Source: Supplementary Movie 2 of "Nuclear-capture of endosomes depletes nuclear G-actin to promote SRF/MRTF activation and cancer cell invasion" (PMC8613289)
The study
The authors work with cultured human H1299 cancer cells and ask how receptors taken up from the cell surface in endosomes may pass signals to the nucleus after hepatocyte growth factor (HGF) activates its receptor MET. One receptor they follow is EphA2, a receptor tyrosine kinase. Importins are proteins of the nuclear import machinery.

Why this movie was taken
To follow EphA2 and one importin together in a living cell. H1299 cells were transfected with EphA2-GFP (green) and mCherry-importin-α5 (red) and imaged by fluorescence time-lapse microscopy. There is a single two-colour panel. The first frame carries the colour labels, the word "nucleus" and a thin white line drawn by the authors; arrows they added may appear in some frames. The file has 30 frames. The frame interval is not stated for the movie (the paper's stills from it are 10 s apart), no clock or scale bar is seen in the first and last frames, and it is not stated whether HGF was added here.

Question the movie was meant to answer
Where are the EphA2 and importin-α5 signals relative to each other and to the nucleus, and how does this change over time?

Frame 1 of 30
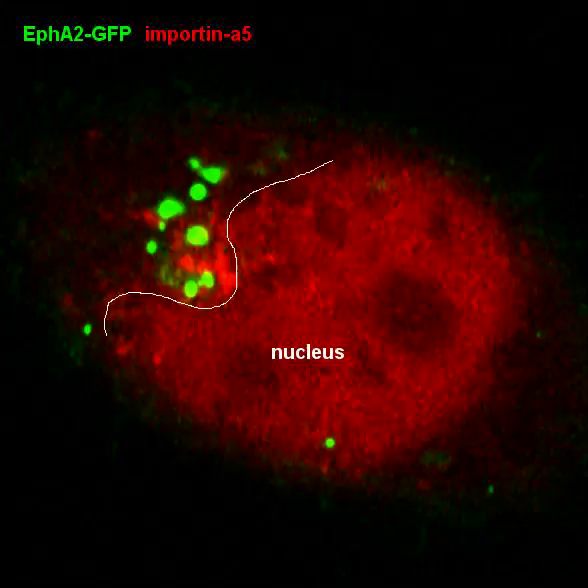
In this H1299 cell, EphA2 sits mostly in internal compartments beside the nucleus, while importin-α5 is mainly inside it. EphA2 is a single-pass membrane receptor that is normally taken up from the surface into endosomes, which motors carry along microtubules, often toward the cell centre. Importin-α5 is a soluble adaptor: with importin-β it carries proteins bearing a nuclear localization signal through nuclear pores, RanGTP releases them inside, and the adaptor is exported for reuse. The movie asks whether the two meet at endosomes near the nuclear envelope, and whether the receptor carriers move relative to it.

EphA2-GFP fills about ten bright round bodies, probably endosomes or lysosome-related compartments. Most cluster in and just outside a nuclear indentation traced by the authors' line, perhaps the centrosome and Golgi region; only a few small ones lie elsewhere. Importin-α5 fills the nucleoplasm but is weaker in a large region that is probably a nucleolus. It is also concentrated in cytoplasmic patches inside the indentation, against the envelope and touching several EphA2 bodies, some of which show partial signal overlap. This places the proteins close together but does not show binding; overexpression could contribute to the patches. No large EphA2 body lies within the nucleus, but on the side away from the indentation one small vesicle already overlaps the rim of the nuclear importin-α5, at a depth this plane cannot tell.

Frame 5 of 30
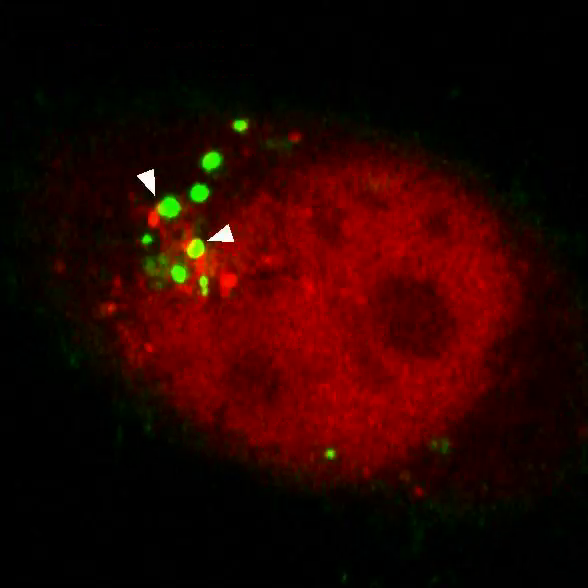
The EphA2 compartments are being rearranged within the nuclear indentation, while importin-α5 patches stay beside some of them. One body marked by an arrowhead moves deeper into the importin-rich pocket, then shifts partly back. By now its signals overlap more strongly, with importin-α5 concentrated along its edge. The other marked body moves little; importin-α5 condenses into a compact patch that ends up against its side, touching but largely separate.

These short, reversible shifts suit tethered endosomes tugged by opposing microtubule motors, though motors are not seen here. Near the envelope, two adjacent bodies separate and the smaller becomes a doublet, perhaps by fission or because two vesicles have been resolved. A small outer body drifts away from the cluster, so movement is not uniformly inward.

The overlap could mean importin-α5 recruitment to the endosome surface, but closely packed vesicles at different depths could also produce it. Nuclear importin-α5 is essentially steady, and no EphA2 body clearly enters the nucleus.

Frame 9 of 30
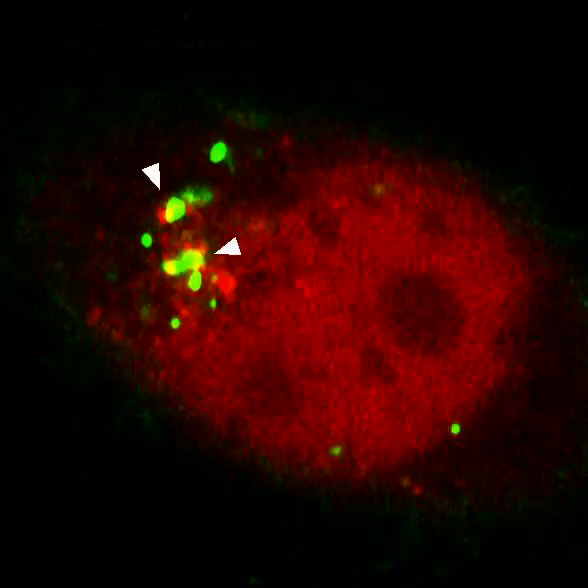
The EphA2 compartments in the nuclear indentation are coming into contact, and importin-α5 now overlaps both marked bodies. At the outer marked body, the importin-α5 patch that had been largely separate spreads into the EphA2 signal on the touching side. Strong importin-α5 covers more than half of the body midway but less than a third by now, and part of the patch still protrudes at its edge. The contact lasts while the overlap changes, which suits loose docking at the endosome's cytosolic face or a patch sliding above or below it; neither would prove binding.

The inner marked body gathers with neighbouring EphA2 bodies into a tight clump, which then rearranges into an elongated chain with a distinct lobe beside it. Partial re-separation suggests docking or brief contact rather than complete fusion, though stacked vesicles could look alike.

Nearby, one EphA2 body flattens and dims, through deformation or by leaving focus, and the outermost large body moves away with a thin tail, possibly a membrane tubule. The nucleus also begins to move away from the cluster: its nucleolus shifts by about 2% of the nuclear length and the importin-filled arm bordering the pocket draws back by about 7%, so the pocket widens, probably as the nucleus slides or changes shape. A small EphA2 body becomes compact at the opposite nuclear margin, but entry is not evident. The nuclear importin-α5 level remains nearly steady.

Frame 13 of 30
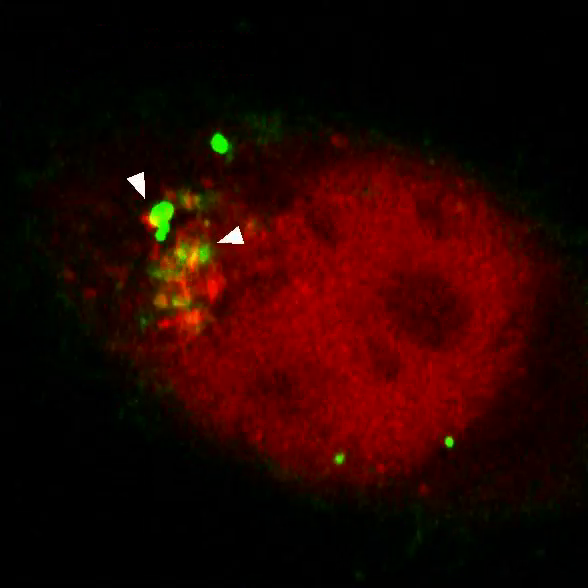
The EphA2 compartments near the inner arrowhead lose their discrete form, while the outer marked endosome persists and gains a neighbour. The inner chain first separates and regroups, and its lower lobe shifts outward along the pocket. Then, within one frame, these bright bodies give way to faint, patchy EphA2 signal intermingled with importin-α5. About three-quarters of the recorded EphA2 signal stays in this area although almost no bright, compact part is left, so much of it has spread out rather than gone (the bright bodies were saturated, so the true loss may be larger). Defocus, rapid movement while the image was taken, or abrupt fragmentation or tubulation of the endosomes could each spread it this way. The steady outer endosome argues against a whole-field focus loss, not a local depth change. The mixed signal is therefore not proof that EphA2 was released or handed to importin.

A small EphA2 vesicle travels to the outer endosome and ends up attached as a lobe, suggesting docking or early fusion. Importin-α5 there has retreated to one edge, so the broad overlap noted earlier was transient, although contact persists. The nucleus keeps shifting away, its arm beside the pocket drawing back by about a further 4% of the nuclear length. Nuclear importin-α5 stays nearly steady, with no corresponding EphA2 rise inside the nucleus; the two small EphA2 bodies at the opposite side remain near its margin.

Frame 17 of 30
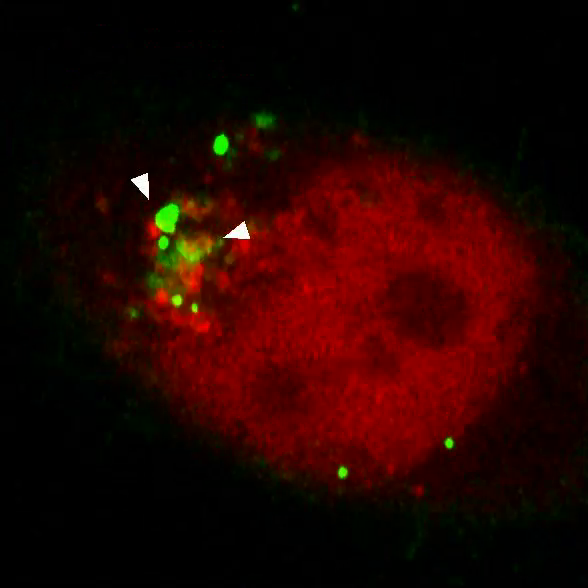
The inner EphA2 compartment reappears, then fades again, which makes endosomes moving in and out of the focal plane more likely than the one-way fragmentation considered earlier. Its signal is faint and mixed at first, then brightens within one frame into an elongated body that overlaps importin-α5, especially toward the nucleus. Next, the bright part contracts to the side away from the nucleus, and by now only a diffuse mixed patch remains. Reversible tubulation or clustering is still possible.

The small EphA2 vesicle attached to the outer marked endosome detaches and stays close by, so its contact was probably docking without fusion. An importin-α5 patch keeps touching that endosome's side, still largely separate from it. Two compact EphA2 vesicles become distinct among importin-α5 patches deeper along the pocket; they may be arriving carriers or fragments.

Nuclear importin-α5 stays steady and EphA2 does not visibly accumulate inside the nucleus, so these repeated encounters show proximity, not import.

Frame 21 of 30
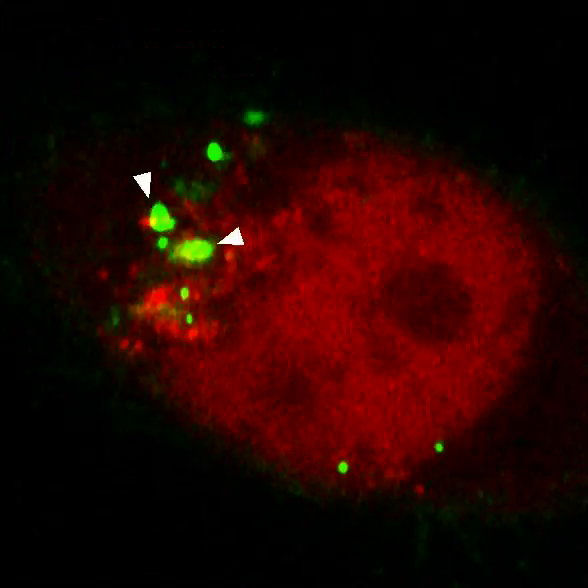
The inner EphA2 compartment re-forms as a compact endosome-like body and this time keeps its form. Its diffuse patch first condenses into a bright body with a smaller lobe toward the nucleus, then becomes rounded, and finally lengthens into an oval. This return supports movement through the focal plane or reversible clustering over permanent breakdown. Importin-α5 still overlaps it, while much of the surrounding importin-α5 thins and a gap opens to the patches deeper in the pocket. The remaining signal could therefore be carried on the endosome, although overlap in depth could give the same picture.

The outer endosome keeps its importin-α5 patch on the same side, with slight overlap by now, and its small neighbour remains unfused. A faint EphA2 patch nearby separates from importin-α5 and shifts outward, so association is not universal. The two deeper vesicles realign but stay among importin patches. Nuclear importin-α5 remains steady, and no EphA2 entry is evident.

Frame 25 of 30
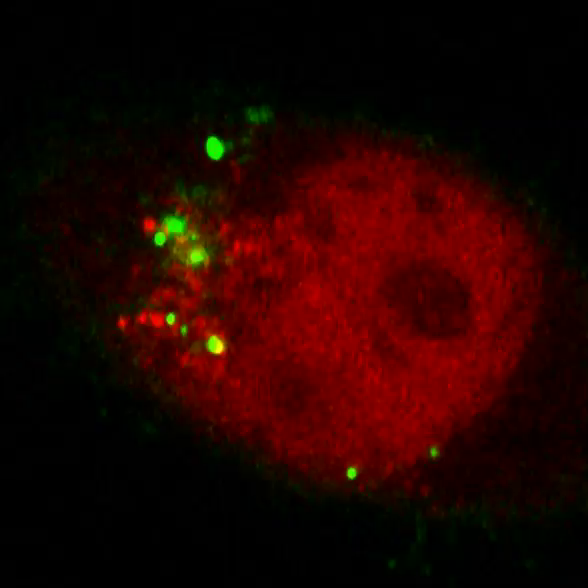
A new EphA2 compartment carrying overlapping importin-α5 signal appears deeper in the nuclear indentation, while both marked endosomes lose their compact arrangement. EphA2 first brightens as an elongated patch within the importin-rich pocket, then becomes a round body that stays put for a frame. By now that site has lost it, and a similar double-labelled body lies about a sixth of the nuclear length away, at the nuclear side of the pocket. This is probably one endosome making a fast motor-driven run with importin-α5 aboard, but a second body rising into focus could look the same.

The inner endosome loses its compact form once more: it spreads into a mixed patch, from which a smaller bright core re-emerges. The outer endosome shrinks, briefly stretches toward that patch and rounds up again, while its importin-α5 patch becomes separated by a gap, so that the contact, though it lasted about twenty frames, was not permanent. Nuclear importin-α5 declines only slightly, and EphA2 entry is still not evident.

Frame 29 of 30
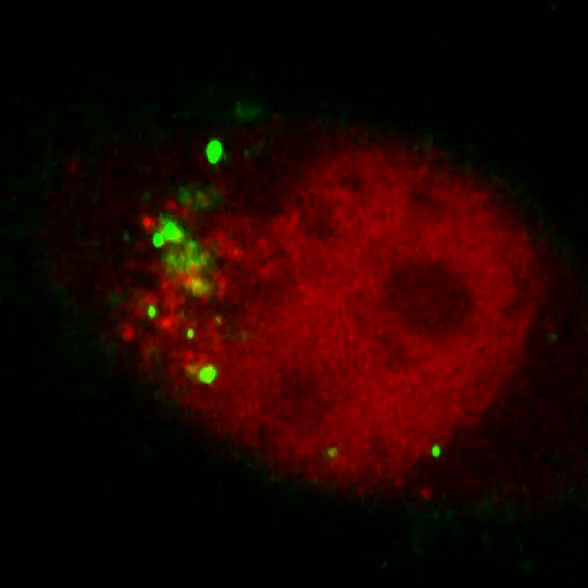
A large EphA2 compartment probably shuttles back and forth near the nuclear margin rather than running steadily toward the nucleus. The body at the nuclear side of the pocket vanishes as a similar one appears back outward beside an importin-α5 patch. One frame later that site has lost it, and a body sits well beyond the border first drawn for the nucleus, over its blurred margin, where the surrounding importin-α5 is roughly three-quarters of the nuclear level; it then shifts by about one body width. Opposing motors could drive such jumps, though different endosomes crossing focus would look similar. The importin-α5 signal on the body falls nearly to that of its surroundings after the first jump, and by now a small patch touches its outer side, so the association looks changeable. The body may lie in an envelope groove, or above or below the nucleus.

The inner marked endosome stays compact, elongates, then abruptly spreads into another mixed patch. The outer one keeps its unfused neighbour.

At the opposite nuclear margin, one small EphA2 vesicle drifts inward over several frames and dims, returning to about the depth within the nuclear importin-α5 outline where it lay at the start. This is a back-and-forth movement rather than a first entry; it may lie in an envelope fold, above or below the nucleus, or inside, which this single plane cannot decide. Bulk nuclear importin-α5 is nearly unchanged over these frames.

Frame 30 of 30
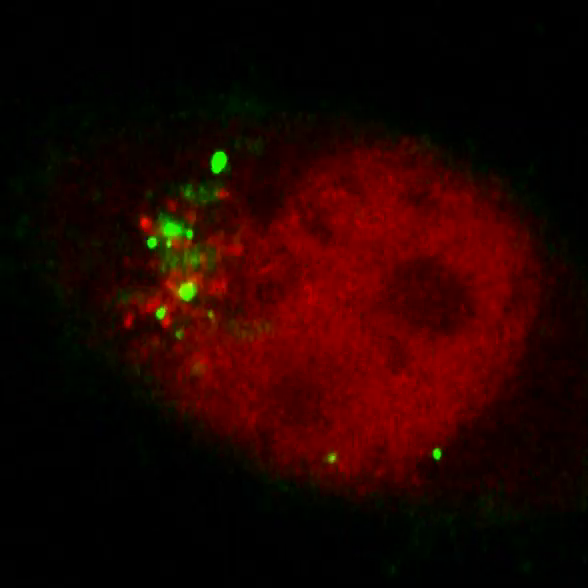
EphA2 compartments beside the nucleus switch arrangement once more within a single frame. The large body at the nuclear margin leaves only a faint double-labelled trace, while a bright round one appears farther outward, with importin-α5 around and overlapping its edge. The bright part of a diffuse mixed patch already lay within about half a body width of this site, so that patch condensing or coming into focus as the deeper body left focus is the simplest reading. A fast return run of nearly a quarter of the nuclear length would fit the shuttling proposed earlier but is not needed.

The outer endosome's small neighbour separates by a clear gap and another vesicle appears on its nuclear side, consistent with reversible docking, possibly fission. At the nuclear edge of the pocket a faint EphA2 streak becomes clearer, perhaps a blurred moving carrier.

The small vesicle overlapping nuclear importin-α5 at the opposite margin brightens slightly rather than dispersing, and its depth remains unknown. The movie therefore ends with repeated, changeable EphA2–importin-α5 proximity beside the nucleus. Nuclear importin-α5 has fallen gradually by about a tenth since the start, as slow bleaching could produce, and EphA2 import remains undemonstrated.

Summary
EphA2 is a membrane receptor, so after uptake it travels inside endosomes. Importin-α5 is a soluble adaptor that shuttles through nuclear pores. Frames are used as times because the movie's interval is unstated.

In frame 1, importin-α5 fills the nucleoplasm and forms cytoplasmic patches in a nuclear indentation, where most bright EphA2 bodies, probably endosomes, cluster. In frames 5–9, importin-α5 comes to overlap both marked bodies and the inner one joins a chain. Over frames 8–13 the nucleus shifts away from the cluster by about 3% of its length and its arm beside the pocket draws back by about 12%, so the pocket widens. In frames 9–13 the overlap on the outer body shrinks to one edge, and the inner chain becomes a diffuse mixed patch. The inner body returns and fades by frame 17, re-forms by frame 21 and spreads again later, so reversible clustering, fast movement or focus changes fit better than breakdown. In frames 22–30, a large EphA2 body, double-labelled at first, seems to shuttle near the nuclear margin, although different bodies crossing focus could look alike. Nuclear importin-α5 falls smoothly by about a tenth, as bleaching could produce.

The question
The movie answers this partly. Most EphA2 lies in compartments beside the nucleus, whereas importin-α5 is mainly nuclear with extra patches among those compartments. One importin-α5 patch touches the outer body for about twenty frames, to frame 22, then a gap opens. Overlap is more changeable: strong importin-α5 covers more than half of that body in frames 7–8, under a third in frame 9 and a few per cent in frame 17; it is strong on the deeper body in frame 25 and weak by frames 27–28. Shifting the EphA2 outlines by about a body width usually gives as much overlap in this crowded pocket, except in a few frames (clearly 9, 11, 13 and 23). Proximity and long contact are clear, but binding and joint transport are not. In frames 27–29 the large body overlies the nuclear margin, well beyond the border drawn in frame 1; it may lie in a groove, above, below or inside. One plane without an envelope marker cannot show import.

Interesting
1. The outermost large EphA2 body stays almost free of importin-α5 (frames 1, 9, 17, 25, 30), so the overlap elsewhere is not simply EphA2-GFP signal leaking between channels. Importin association may depend on endosome identity or on position near the nucleus. In neuronal axons, importin-α5 correlates with Rab7 and partly moves with late endosomes (PMC11982482). I am confident of the difference but not its cause. Rab5, Rab7 and LAMP1 markers, plus forced relocation of endosomes, would separate these possibilities.

2. Cytoplasmic importin-α5 patches spread from close to the envelope (frame 1) into scattered puncta along the pocket (frames 25, 30) as the pocket widens. Importin-β1 patches crowd a similar pocket in the companion movie. They could be membrane-bound pools, cargo complexes, overexpression aggregates or stress granules, which recruit importin-α5 in stressed cells (PMC3694919). The redistribution is moderately sure. Endogenously tagged importin-α5, a G3BP1 marker, photobleaching recovery and correlative electron microscopy would test this.

3. A small EphA2 vesicle at the opposite margin overlaps the nuclear rim in frames 1–13, moves out to the edge around frames 17–18 and is back at its first depth by frames 29–30. It was therefore not simply entering, and may move in an envelope fold or over the nucleus. Depth is very uncertain; fast three-dimensional imaging with a lamin marker would resolve it. In other cells, endosomes associated with the nuclear envelope have been proposed to deliver receptors such as EGFR to the nucleus (PMC6721735).

